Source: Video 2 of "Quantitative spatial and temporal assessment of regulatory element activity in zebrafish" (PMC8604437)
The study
The authors place two enhancers, each with its own fluorescent reporter, in one DNA cassette at a chosen site in the zebrafish genome, and image living embryos to compare where and when each enhancer is active.

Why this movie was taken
It compares two enhancers from the mouse Shh locus, SBE2 and SBE4, both earlier reported to be active in the developing forebrain of mouse embryos. In this transgenic line SBE2 drives eGFP (green) and SBE4 drives mCherry (shown red to orange); three copies of the cHS4 insulator lie between the two units, meant to stop each enhancer acting on the other's reporter. No mutation or drug treatment is being tested. One live embryo is shown; the panels are not labelled but appear to be, left to right, both channels merged, green alone and red alone. Embryos were anaesthetised, mounted in agarose and held at 28.5°C; time-lapse was by spinning disk confocal. Images are 1 h apart, from 54 to 69 hours post fertilisation (hpf, printed top left). Scale and embryo orientation are not stated.

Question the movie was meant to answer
Where in the developing forebrain is each enhancer's reporter seen, how do the two patterns relate in space, and do they change over this period?

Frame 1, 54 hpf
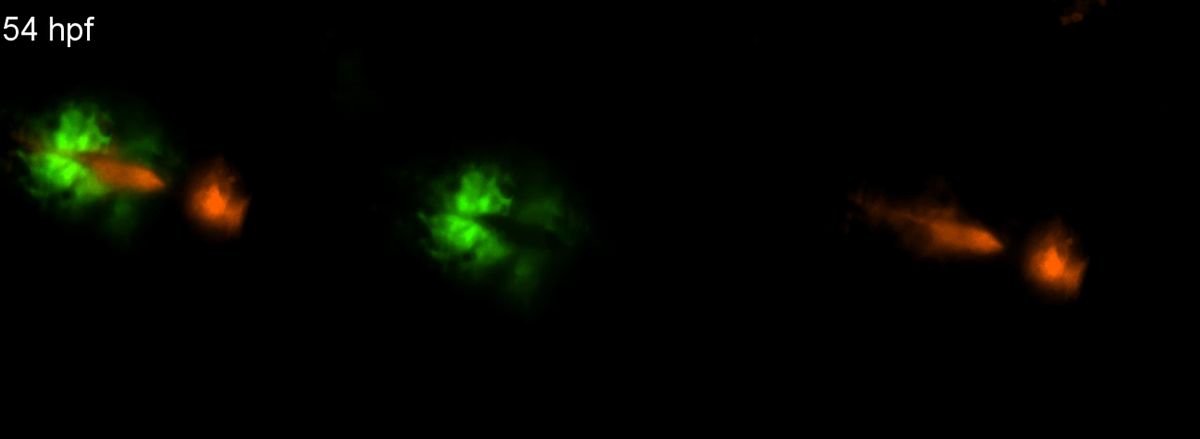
Shh is a secreted signal that patterns the ventral forebrain, and its expression there depends on distant enhancers, each bound by its own set of transcription factors. In this embryo, mouse SBE2 drives eGFP and mouse SBE4 drives mCherry from one genomic site, with insulators between them. Zebrafish cells therefore read both enhancers in the same chromosomal setting, and differences between the reporters should mainly reflect which regulators each cell contains. Both fluorescent proteins are long-lived, so the signal reports accumulated activity rather than transcription at that instant.

At 54 hpf both enhancers have already been active, and each dominates a different place. SBE2-eGFP fills two patchy lobes, probably left and right of the brain midline, with weaker eGFP further along on both sides. SBE4-mCherry is strongest in a narrow wedge between the weaker eGFP regions and in a separate compact group beyond the wedge's tip, where eGFP is not evident. The wedge coincides with a gap in eGFP, which argues against general cross-activation across the insulator. The territories are not exclusive, however: weaker mCherry extends between the lobes and across parts of both, so about 40% of the eGFP signal lies where mCherry is also detectable. The same line at 30 hpf has a strong zone of overlap, so some of these cells may carry both reporters, though cells at different depths would look the same. Human SBE2 labels the rostral and caudal hypothalamus in zebrafish (PMC4452300), making hypothalamus a candidate for the lobes, but with orientation unstated I cannot assign them.

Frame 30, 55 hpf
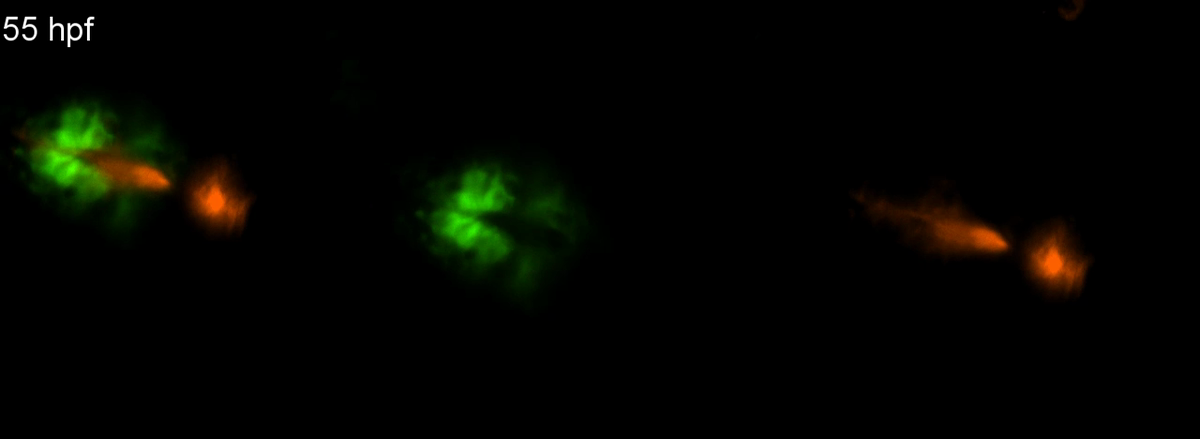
Both enhancers keep their main territories over this hour: SBE2-eGFP in the paired lobes, SBE4-mCherry in the midline wedge and in the separate cell group beyond it. The gap in eGFP still matches the wedge, so neither reporter has spread into the other's main domain.

The weak mCherry shared with the SBE2 lobes is already falling, by about a quarter within the lobes, while the wedge and the separate group each lose only about a tenth. Total eGFP falls by about an eighth. Cells in the shared zone may be making less SBE4 reporter, leaving the wedge as the main midline domain. mCherry within the wedge is also more concentrated toward its tip, and the tip lies closer to the separate group, which has hardly moved. However, the fine pattern of eGFP patches has shifted and softened, so a small tilt or change in the depth being sampled probably contributes. I would not yet call it a change in enhancer activity.

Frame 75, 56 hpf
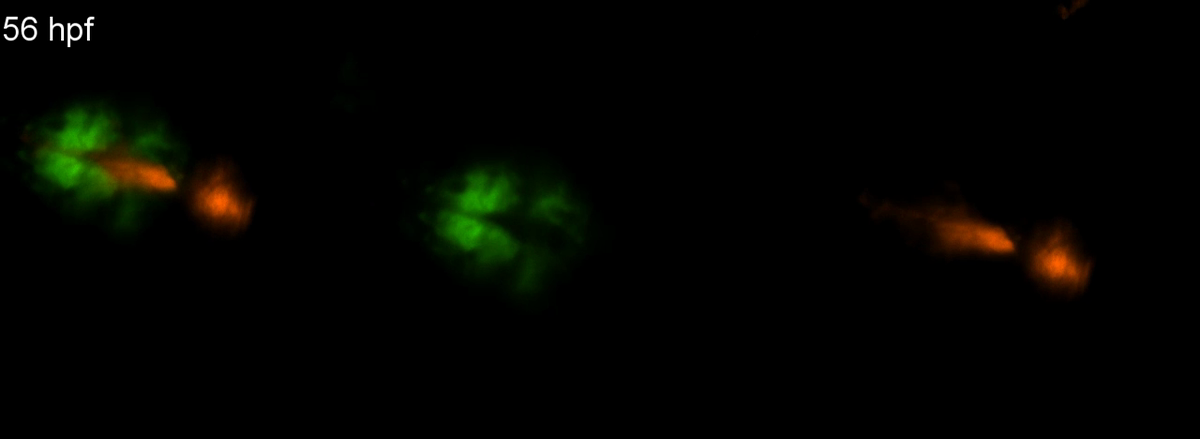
The overlap between the two reporters is shrinking fast. Weak SBE4-mCherry between the SBE2 lobes falls by about half over this interval, and only about a fifth of the eGFP signal now coincides with detectable mCherry, down from about a third. The wedge and the separate SBE4 group each lose only about an eighth to a seventh of their mCherry, so general bleaching does not explain the faster loss near the lobes. Cells there may have stopped renewing mCherry, or may be leaving the sampled depth.

Within the SBE2 territory, the paired lobes dim by about a fifth, while one of the weaker flanking cell groups beside the wedge becomes slightly clearer. Those flanking cells may be accumulating eGFP. Bleaching could dim the lobes but would not brighten the flank, so a slight change in tilt or depth probably contributes. The separate SBE4 group keeps a bright core, but the core has shrunk.

The wedge's tip, the lobes and the separate group have all moved in the same direction, with the gap between the two SBE4 populations essentially unchanged. That fits drift or growth of the whole head better than SBE4 cells migrating toward the group.

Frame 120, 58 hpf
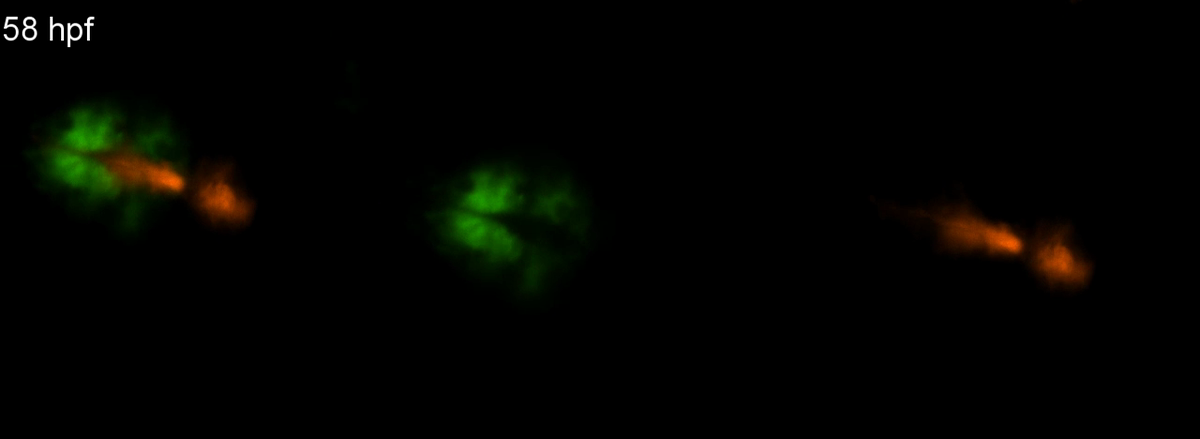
The two SBE4 populations are drawing closer together while each enhancer keeps its main territory. The wedge's tip advances steadily along the midline, and the SBE2 lobes shift the same way, but the separate SBE4 group stays almost in place, so the gap narrows by about a third. Drift of the whole head, which I favoured earlier, cannot explain this alone. A change in brain shape or tilt as the head grows could shorten the apparent distance. SBE4 cells crawling toward the group is less likely, since the neighbouring lobes move too.

mCherry falls by about a quarter in the separate group but becomes slightly stronger at the wedge's tip, so uniform bleaching does not fit. The group may be turning deeper, or its cells may be making less reporter; these frames cannot separate the two. The weak mCherry between the lobes keeps falling, to about a fifth of its 54 hpf level, so the reporters are now almost mutually exclusive there. The flanking SBE2 cells have dimmed again, which weakens my suggestion that they were accumulating eGFP.

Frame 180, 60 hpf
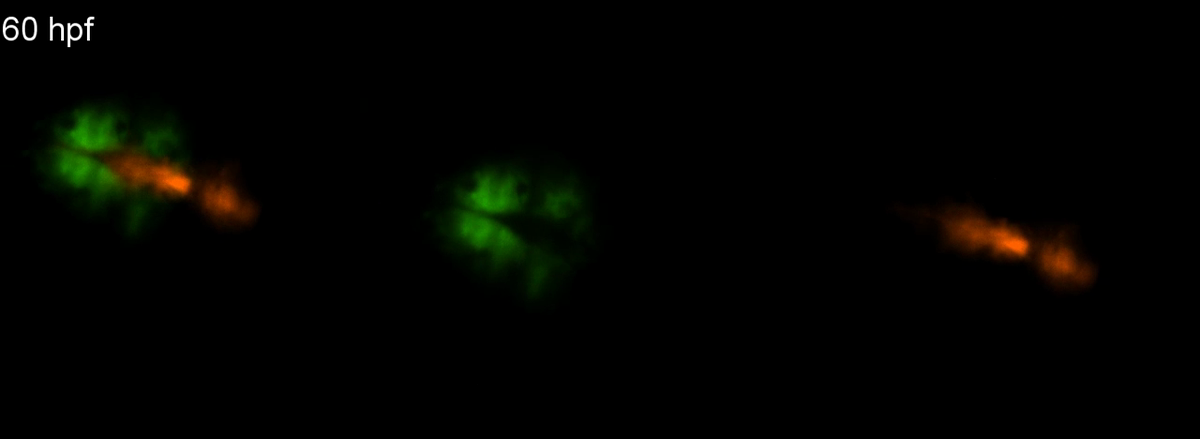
The SBE4 populations now behave in opposite ways while the enhancers keep separate territories. mCherry rises in the wedge by about a seventh, mostly at its tip, while the separate group loses nearly a quarter. Loss by bleaching or a weaker detector would lower both, so tip cells may still be making or maturing reporter as output falls in the group. The tip coming into better focus as the group turns deeper would look the same.

The two populations continue to converge, more slowly than before. The wedge's tip moves more than the SBE2 lobes or the separate group, and the gap narrows by about a quarter as mCherry between them rises relative to the fading group. Forebrain reshaping or rotation, with cells at different depths moving by different amounts, could produce this; no cell is seen crossing the gap.

The SBE2 lobes keep almost all their eGFP. Rounded eGFP-free spots beside one lobe have become sharper, and the adjacent flanking group is slightly clearer. They could be unlabelled cells, vessels or overlying pigment cells; a small change in sampled depth could reveal them without SBE2 activity changing.

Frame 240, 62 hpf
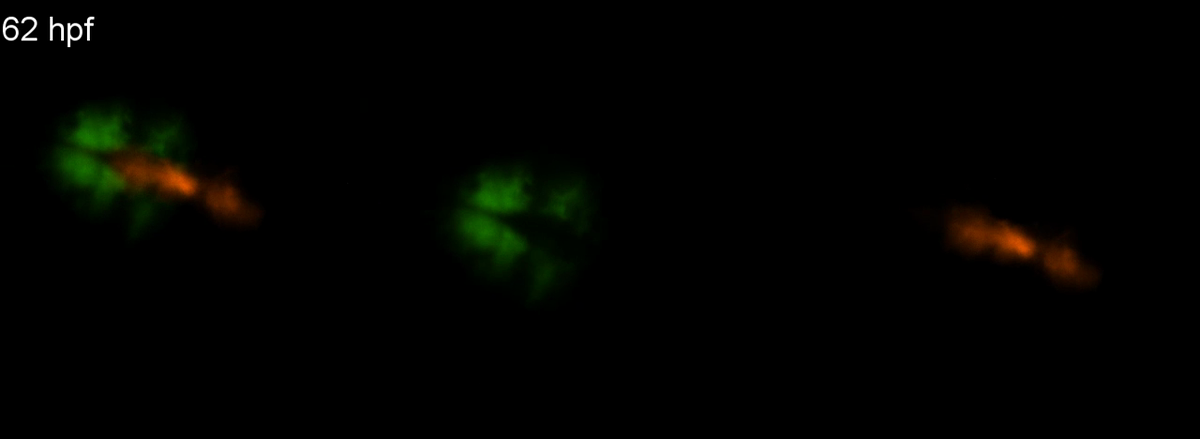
Both enhancers keep separate territories, and all populations edge the same way along the midline. The SBE2 lobes and the SBE4 wedge's tip move more than the separate SBE4 group, so the gap shrinks by nearly a third. This fits growth or a changing tilt of the head, with foreshortening between tip and group, better than migration of SBE4 cells.

Reporter signal now falls everywhere, but unequally. eGFP in the SBE2 cells and mCherry in the wedge each drop by about a fifth, while the separate SBE4 group loses about two fifths. The wedge's tip weakens, so mCherry becomes more even along the wedge and tip cells no longer show net accumulation. The eGFP-free spots beside one lobe have also blurred. A shared cause, such as a change in sampled depth or some bleaching, may explain the common loss, but the group's loss is twice as large and needs something more: less reporter synthesis, faster turnover, or cells turning deeper there than elsewhere. The faint mCherry between the lobes is now almost undetectable.

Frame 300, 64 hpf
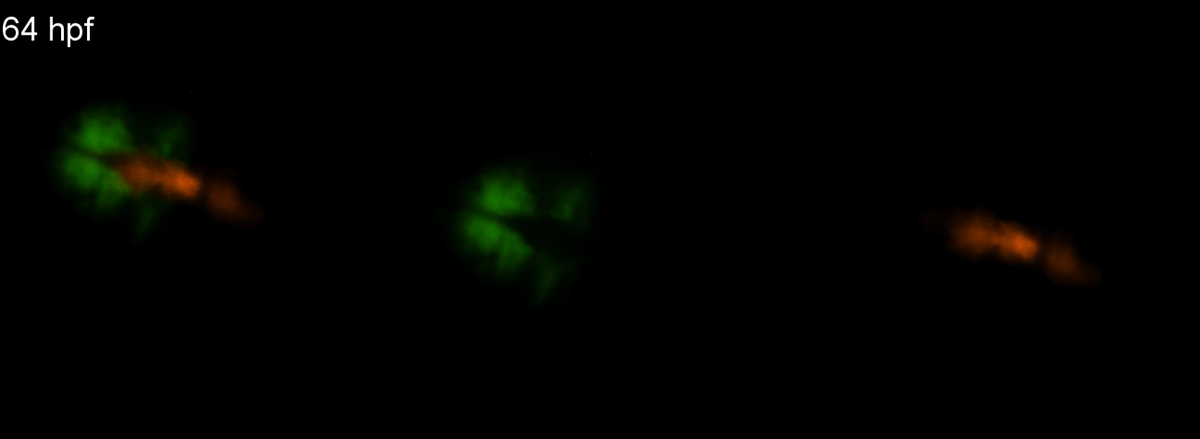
Both enhancers keep their territories: SBE4 cells still fill the midline wedge between the SBE2 populations, with no sign that either reporter is invading the other's main domain. The SBE2 lobes and the wedge still edge toward the separate SBE4 group, but the group itself now holds still. Slow growth or tilting of the head remains the simplest explanation for the small remaining convergence.

The clearer change is uneven fading. The separate SBE4 group loses over a third of its mCherry, while the wedge loses about a tenth, mainly at its tip, so signal is more even along it. The SBE2 lobes dim only slightly, while one flanking SBE2 group becomes fainter. Uniform bleaching of mCherry would not single out the separate group. Its cells may be diluting or degrading mCherry faster than they replace it, or turning deeper; reporter intensity alone cannot separate these.

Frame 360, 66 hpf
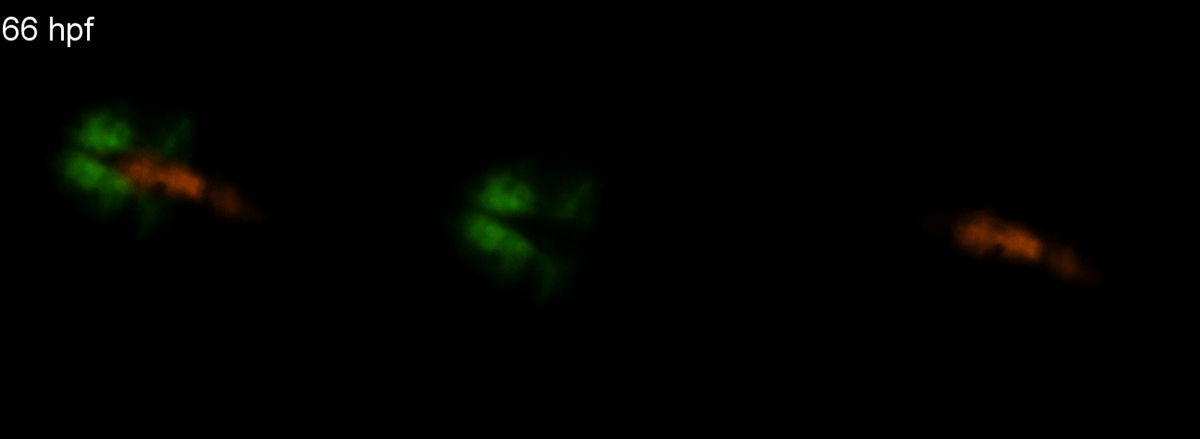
Both enhancers keep their separate territories over these two hours, and the main trend is still loss of SBE4-mCherry, fastest in the separate group. That group loses over a third of its remaining mCherry and grows slightly narrower, while the wedge loses about an eighth and its tip dims until it is little brighter than the body. A small mCherry-free notch in the wedge's flank stays in place relative to the surrounding tissue and looks slightly crisper. Much the same part of the wedge is therefore probably still in view, which makes a large change in depth a weaker explanation for its dimming. Slower mCherry synthesis, dilution or turnover, with some bleaching, remain possible.

The SBE2 cells change less. Their lobes keep most of their eGFP and look slightly more compact, with a clear cleft between them, while one flanking group weakens. The wedge's tip edges a little closer to the separate group, continuing the slow convergence, but the two populations remain distinguishable and show no sign of cell exchange.

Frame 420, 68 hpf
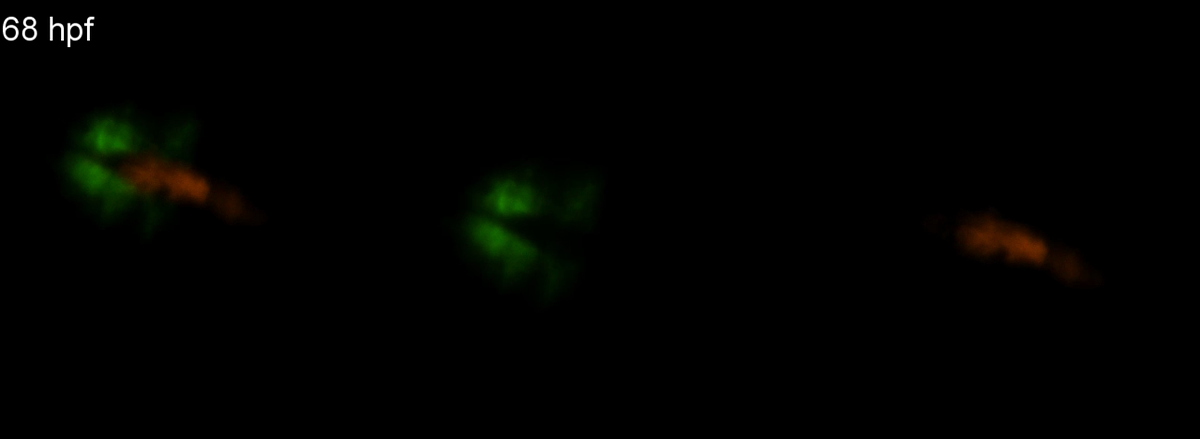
Both enhancers keep their separate territories, so the populations dominated by SBE2 and SBE4 remain distinct 14 hours into the movie. The SBE2 lobes still flank a midline cleft, and the SBE4 wedge still lies in the gap in eGFP, with no sign of either reporter spreading into the other's main domain. Lobes, wedge and separate group shift together by nearly the same amount, so the convergence has essentially paused and the whole head has probably moved or grown.

The SBE4 populations continue to lose mCherry, by about a third in the already faint separate group and a sixth in the wedge. The SBE2 cells dim by about an eighth, but unevenly: one lobe weakens more, while the other shrinks slightly and keeps a bright patch. The flanking eGFP strand also weakens. The mCherry-free notch stays as distinct as before, so the same part of the wedge is probably still in view and a change in depth there remains a weak explanation. Lower reporter synthesis, dilution as the tissue grows, and bleaching remain possible. Because these proteins are stable, their slow fading cannot show when, or whether, either enhancer became less active.

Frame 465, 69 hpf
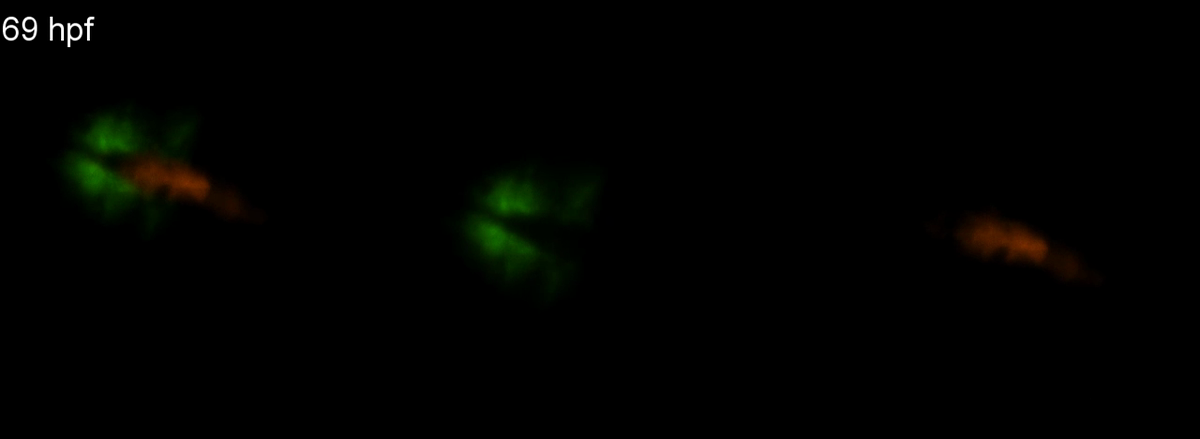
Neither enhancer's territory visibly changes in this last hour. SBE2 cells still form the paired lobes and faint flanking groups, and SBE4 cells still occupy the midline wedge and the dim group beyond its tip. Tissue position is essentially unchanged, and the mCherry-free notch remains in the wedge's flank. eGFP and the wedge's mCherry hold steady, while the separate SBE4 group still fades, by about a quarter from an already very low level. Fading confined to that group again argues against uniform bleaching, though cells turning deeper remain possible.

From 54 to 69 hpf, then, two neighbouring reporter patterns become more exclusive. The strongest SBE2 and SBE4 domains keep their places, but the mCherry that initially overlapped the SBE2 lobes is almost gone. The separate SBE4 group has lost over nine tenths of its displayed mCherry, the wedge a little over half and the SBE2 cells nearly two thirds of their eGFP. Probably the cells come to hold different sets of regulators that favour one enhancer or the other. Stable reporters hide when any enhancer's activity declined, and depth, pigment or bleaching could exaggerate the losses.

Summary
SBE2 and SBE4 are read from one genomic site, so cells with different regulators can accumulate different reporters. At 54 hpf, SBE2-eGFP cells formed paired lobes with weaker flanking groups. SBE4-mCherry was strongest in a midline wedge in the gap in eGFP and in a separate group beyond the wedge's tip, but weaker mCherry also extended between and across the lobes. That overlap halved by about 56 hpf and was almost gone by 62 hpf, so the patterns became more exclusive. The main territories persisted to 69 hpf.

The SBE4 populations drew together, mostly by 62 hpf, then more slowly, and appeared almost continuous by 66–69 hpf. The SBE2 lobes shifted the same way as the wedge, which favours growth, reshaping or tilting of the head over SBE4 cell migration. Fading was unequal. The separate SBE4 group lost signal almost continuously, over nine tenths in all. The wedge brightened at its tip around 58–60 hpf, then faded to a little under half its starting signal. eGFP fell by nearly two thirds, fastest before 57 hpf. Lower synthesis, protein turnover, dilution, depth, overlying pigment and bleaching could all contribute, and stable reporters hide the timing of any enhancer shutdown.

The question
Largely answered for pattern, not for anatomy. SBE2 labels paired lobes and flanking cells; SBE4 labels the midline wedge and a separate group. The strong domains are adjacent and complementary throughout. At 54 hpf about 40% of the eGFP signal lies where mCherry is also detectable; by 68 hpf about 5% does (compare 54, 56 and 62 hpf). An embryo of the same line at 30 hpf shows a strong overlap zone, consistent with overlap that declines with age, though it is a different embryo and view. The separate SBE4 group becomes very faint by 69 hpf. Without stated orientation or anatomical markers, the movie cannot name the forebrain regions; human SBE2 labels the rostral and caudal hypothalamus in zebrafish (PMC4452300), which makes hypothalamus a candidate. The movie also cannot establish co-expression in single cells, or separate changing enhancer activity from reporter persistence and imaging effects.

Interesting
1. The separate SBE4 group loses mCherry far more than the wedge, and even while the wedge brightens at 58–60 hpf. Its cells may reduce SBE4 activity earlier, or turn deeper. I have high confidence in the uneven fading and low confidence in its cause. Full-depth stacks with a constant reference label, plus in situ hybridisation for mCherry mRNA at 54, 62 and 69 hpf, would test this.

2. The weak SBE4 signal overlapping the SBE2 lobes disappears, about half by 56 hpf and nearly all by 62 hpf, faster than the wedge or the separate group fades over the first hours. Cells there may have stopped using SBE4, or moved out of the sampled depth. I have high confidence in the loss and moderate to low confidence in refinement of enhancer use. Single-cell tracking with a nuclear marker and short-lived reporters would distinguish these.

3. The gap between the SBE4 populations closes as the SBE2 lobes move with the wedge, while the wedge's tip moves further than either neighbour. Forebrain reshaping could bring them together, or rotation could shift cells at different depths by different amounts in projection. I am confident of the apparent convergence, not its cause. Three-dimensional tracking against fixed head landmarks, with photoconverted cells, would test both.

